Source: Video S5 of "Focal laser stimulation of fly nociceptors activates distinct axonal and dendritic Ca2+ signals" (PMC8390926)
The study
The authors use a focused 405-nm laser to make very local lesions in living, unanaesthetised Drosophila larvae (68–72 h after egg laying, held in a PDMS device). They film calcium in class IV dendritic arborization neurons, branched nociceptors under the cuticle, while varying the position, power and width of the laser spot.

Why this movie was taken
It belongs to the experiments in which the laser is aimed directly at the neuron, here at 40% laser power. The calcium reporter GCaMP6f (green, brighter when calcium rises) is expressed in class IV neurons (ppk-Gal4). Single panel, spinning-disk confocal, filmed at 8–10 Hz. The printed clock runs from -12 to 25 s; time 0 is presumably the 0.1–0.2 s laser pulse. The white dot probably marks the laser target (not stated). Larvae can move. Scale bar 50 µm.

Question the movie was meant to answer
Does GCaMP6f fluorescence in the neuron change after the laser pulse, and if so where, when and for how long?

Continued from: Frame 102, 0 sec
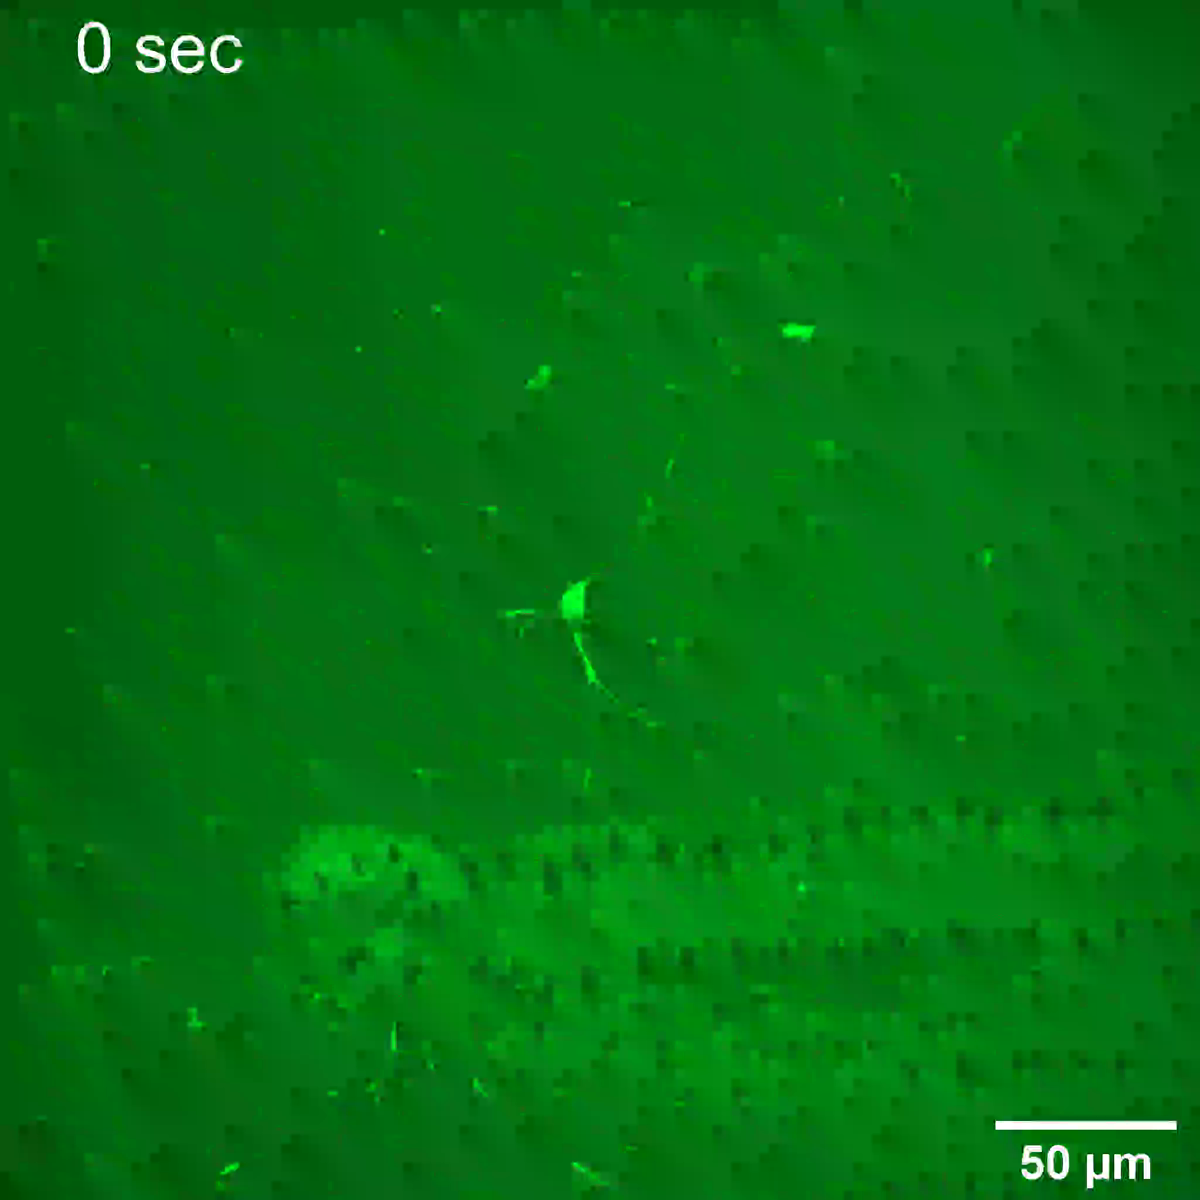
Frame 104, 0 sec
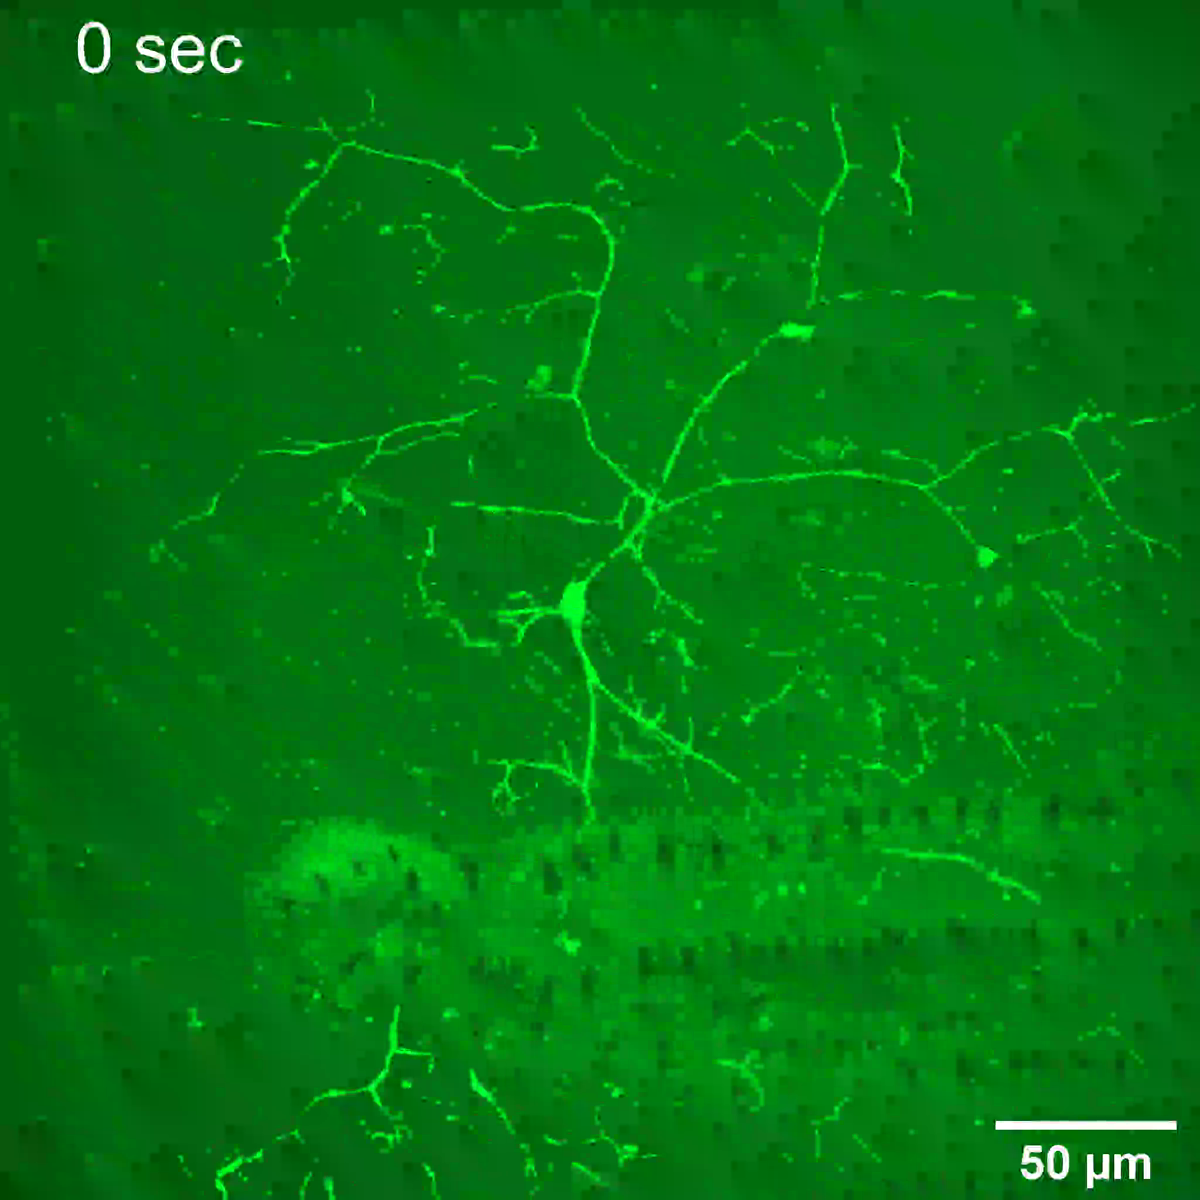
The class IV neuron now responds with a rapid calcium rise through most of its visible arbor. About a quarter of a second after the flash the dendrites are only marginally above rest; one frame later, at roughly 0.4 s, GCaMP6f runs in near-continuous branches reaching over 140 µm from the cell body. The surrounding cuticle brightens little, so neither stronger illumination nor compression alone explains the change.

Near and far branches make nearly the same relative jump in that one frame, with no resolvable wavefront. Calcium diffusing from a tear at the cell body could not travel so far so quickly. More likely, the pulse depolarised the neuron, and that electrical signal opened voltage-gated calcium channels throughout the dendrites. In other work, heating the cell body of a class IV neuron with an infrared laser also raised calcium in near and far dendrites at once, through L-type channels, whereas blue light did not cause such a rise (PMC4786431). Heat or membrane damage therefore seems likelier than light sensing alone, but this movie does not separate them.

Branches beyond the denticle belt also brighten, some detectably one frame before the main arbor, which does not look like a signal arriving last from the target; they may belong to a neighbouring neuron. The denticles barely move, so contraction is unlikely to have triggered the response.

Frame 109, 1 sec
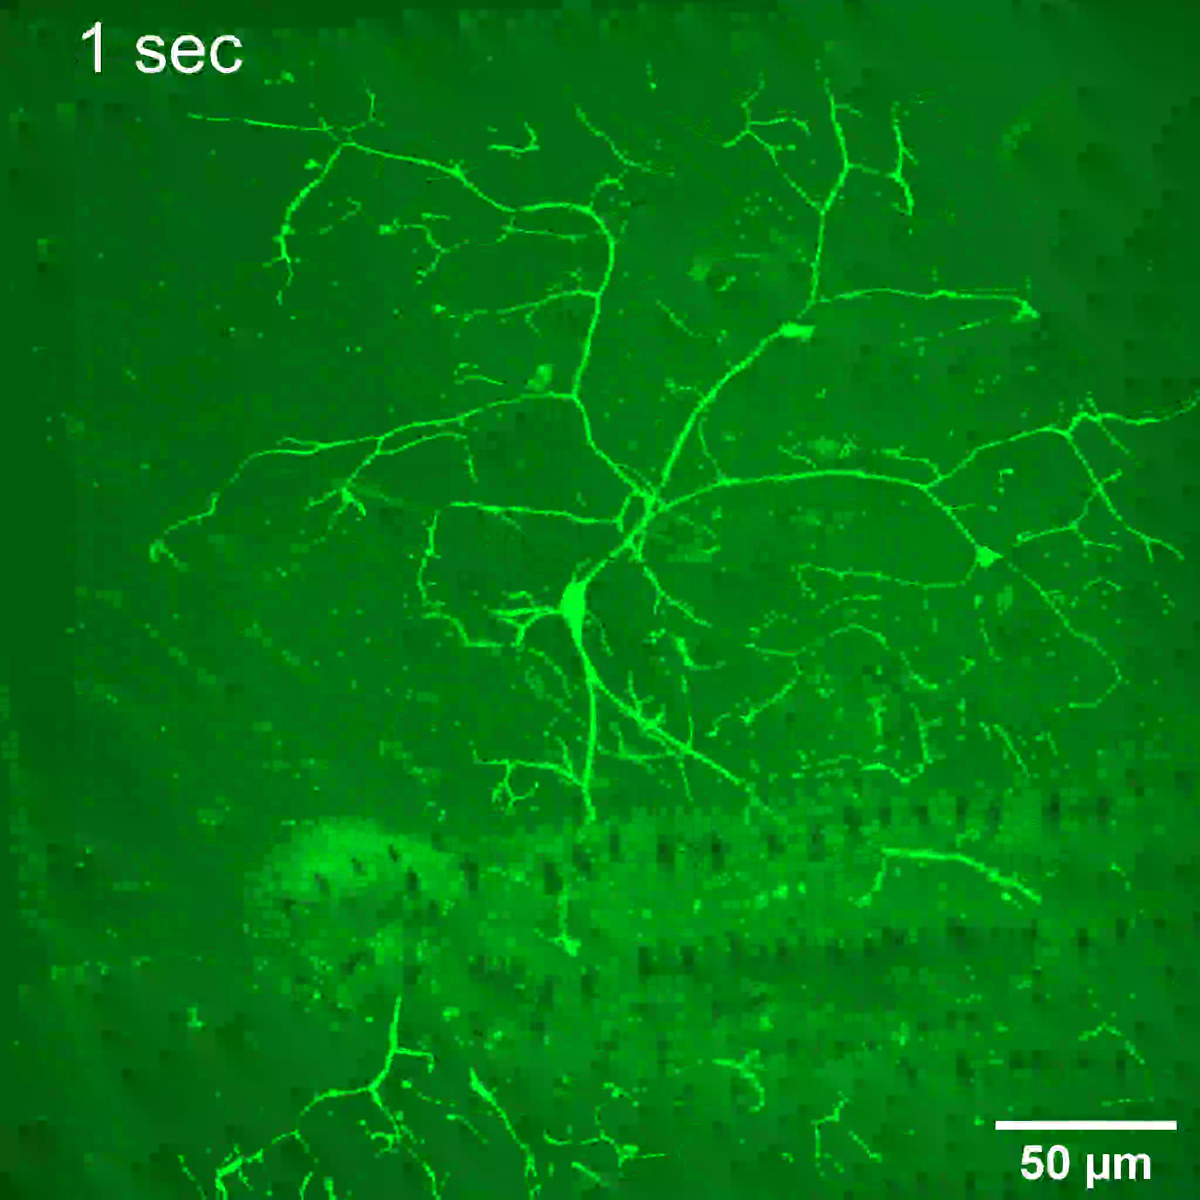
The class IV neuron is still raising calcium throughout its arbor, but the increase is already slowing. Over about half a second, the primary dendrites brighten further and interrupted segments join into continuous fine branches, mostly in the first half of the interval; after that, GCaMP6f changes little. Image refinement may sharpen some twigs, but it would not readily explain the brighter main dendrites.

Fine twigs appear at many distances from the cell body, still with no travelling front. Their later appearance need not mean later calcium entry: they hold little reporter, so they may simply cross the detection limit last. The signal is now about a second past the flash and so clearly outlasts the pulse, consistent with continued depolarisation and calcium entry, although slow reporter unbinding and calcium clearance could also sustain it.

The dendrites stay continuous, without obvious beading or retraction, and the denticles hold still. Any injury is therefore not yet visible as gross structural damage, nor is there a local escape contraction.

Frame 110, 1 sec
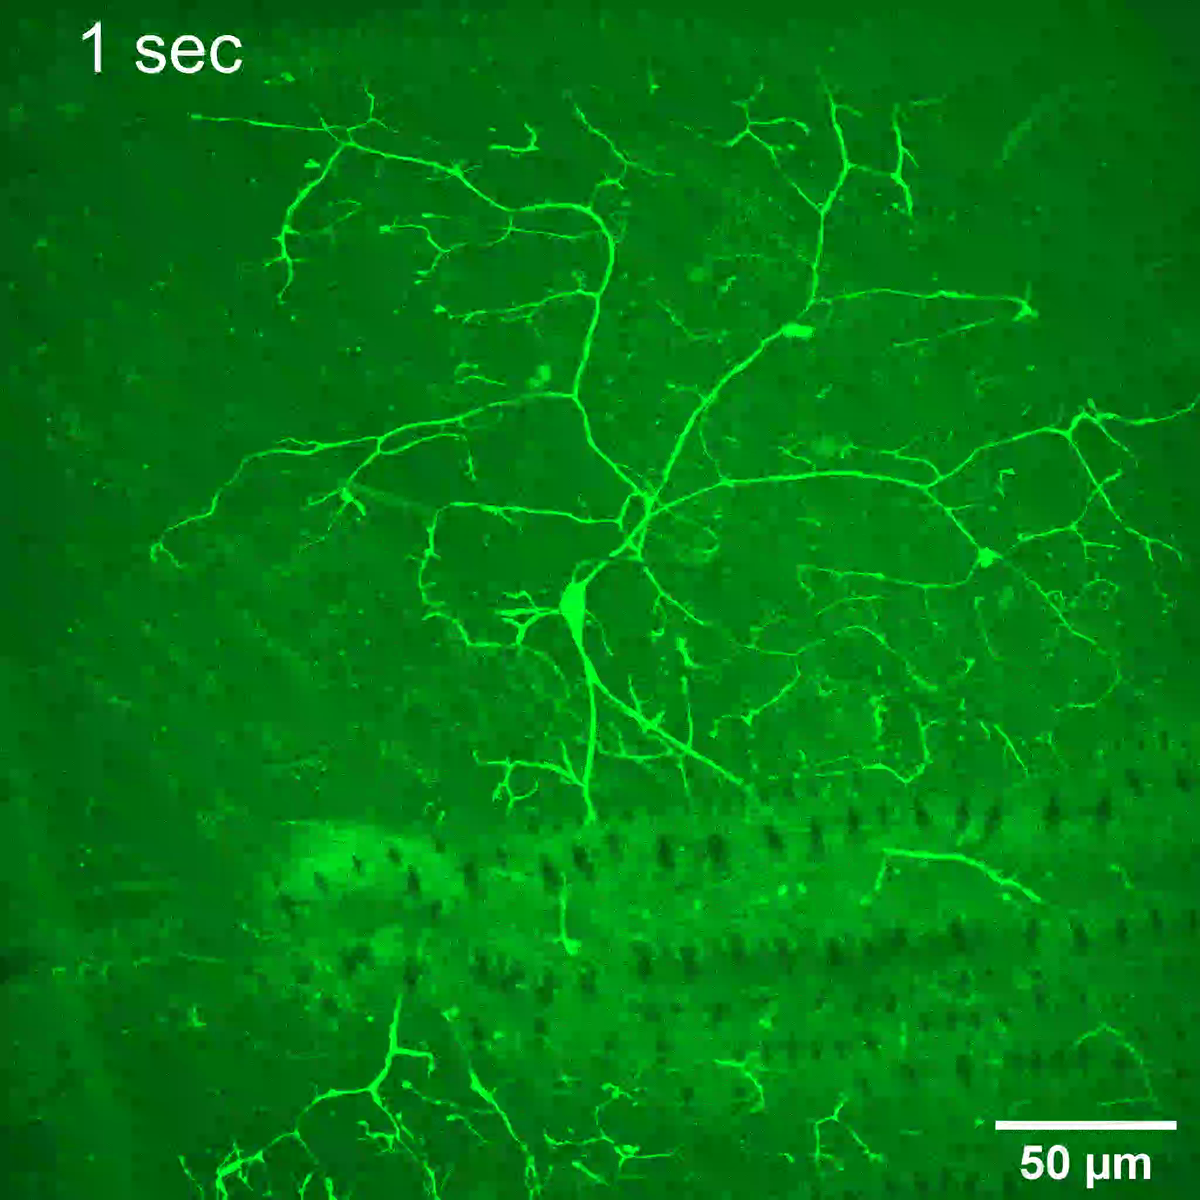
The class IV neuron is near the top of its calcium response, just over a second after the flash: GCaMP6f is high in primary dendrites and distant branches alike, and this is the brightest the arbor has been. Only about an eighth of a second has passed since the previous view. The finer twigs and cuticle texture sharpen together with the denticles, which carry no reporter, so most of this step is a compression refresh and not new calcium entry. Some twigs that seemed to appear late may have been revealed by image refinement in the same way.

So short an interval cannot show whether calcium has levelled off. Many of the thicker dendrites now reach the display's maximum, and the cell body was there already, so further rise in them could be hidden. Branches beyond the denticle belt are high too. The dendrites remain continuous, and the denticles and cell body hold position, so there is still no visible severing, beading or local contraction.

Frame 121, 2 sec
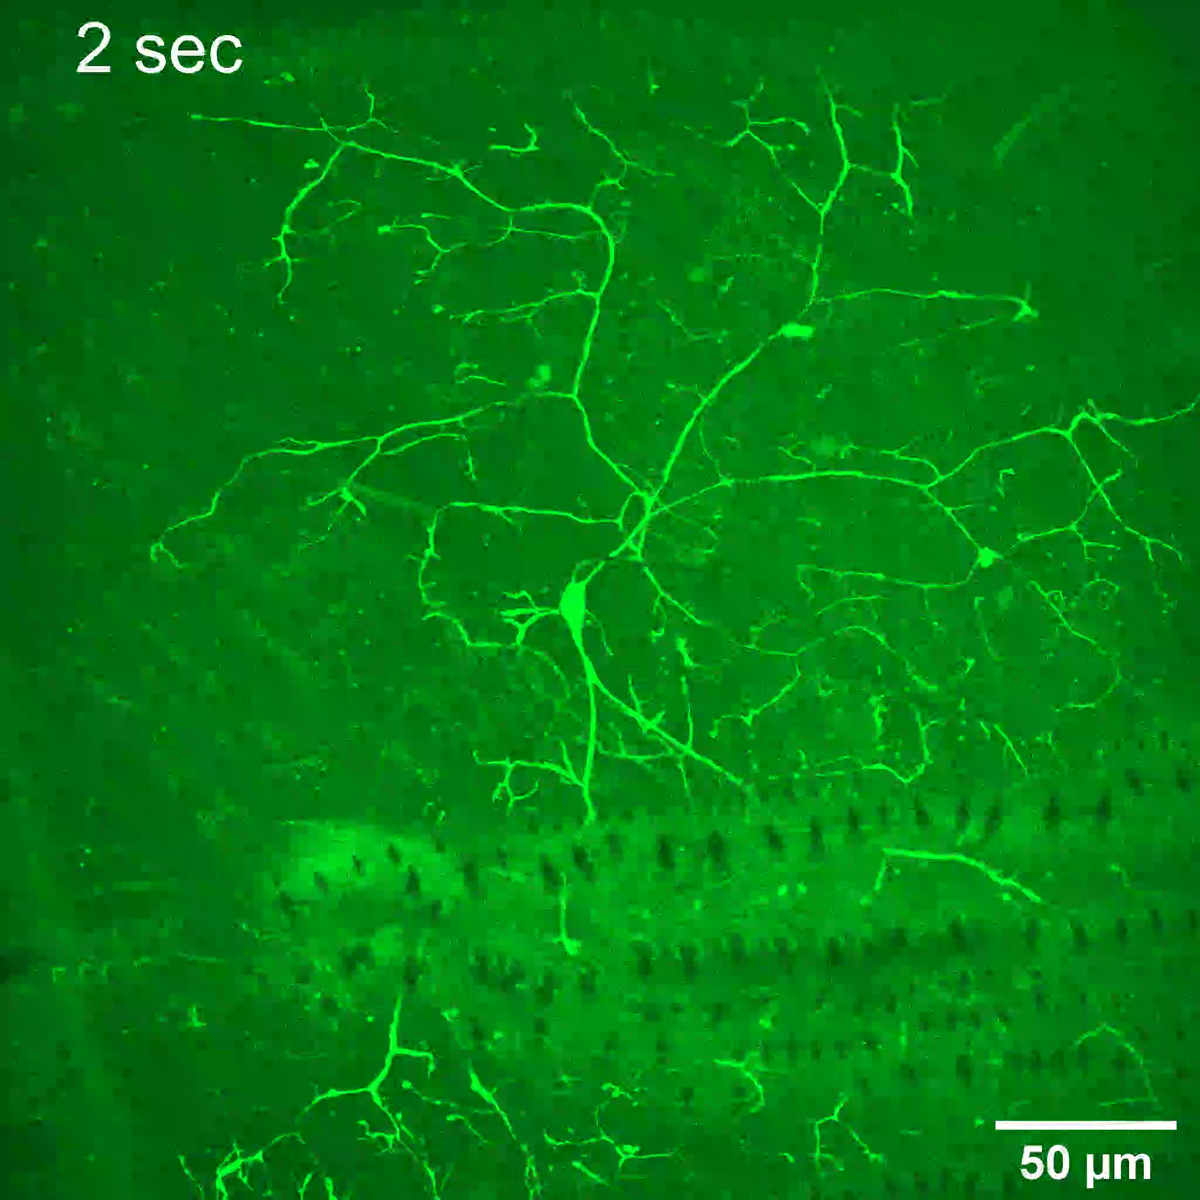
The class IV neuron still carries much of its calcium load over roughly another second, with perhaps the first hint of decline. GCaMP6f dims by only a few per cent in near and far dendrites, and the thin start of one primary dendrite near the main branch point and some fine twigs look slightly fainter by the end.

This is weak evidence for a plateau. The cuticle texture scarcely changes from frame to frame, because the compression carries the picture forward and leaves small changes undrawn, so a modest fall could have begun unseen. A collapse of the response would probably have been drawn, as the rise was.

A signal still high some two seconds after the flash is longer than GCaMP6f usually takes to dim after a brief transient in other neurons, so continued calcium entry, through repeated firing or a leaky membrane, or slow clearance of a large load is likely. The branches beyond the denticle belt stay bright too. The dendrites remain continuous and the body wall still, so neither visible breakage nor a local escape contraction accompanies the response.

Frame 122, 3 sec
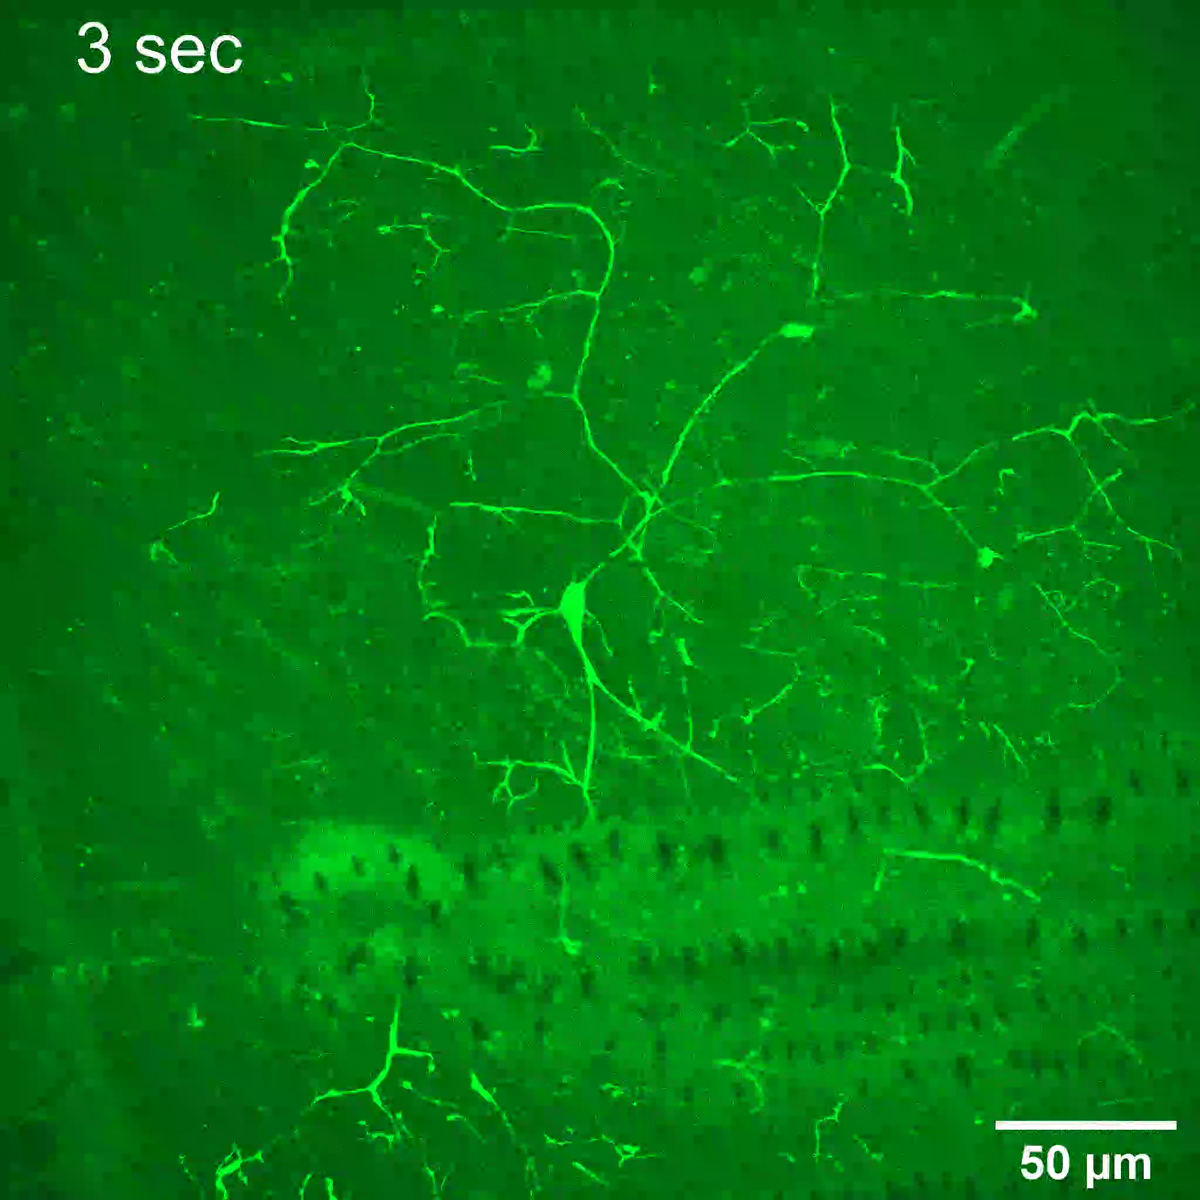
The class IV neuron is clearing calcium. GCaMP6f now stands at roughly three quarters of its highest level in near and far branches alike, about 2.6 s after the flash. The drop appears in a single frame because the compression has just redrawn the picture; it must have built up over the preceding second and a half. Fine twigs fade most visibly and several long branches break into segments.

Calcium removal now probably exceeds entry, as firing slows or channels close and pumps and exchangers export the ion. Thin dendrites have much membrane for their volume, so they could clear first, but their weak signal also drops below detection sooner. The cell body stays bright, which says nothing, since it saturates the display even at rest.

The remaining segments hold their positions, so the gaps look like dimming rather than fragmentation. Similar decline at near and far branches argues against a large, unsealed leak flooding the whole cell. Branches beyond the denticle belt fade too, slightly less.

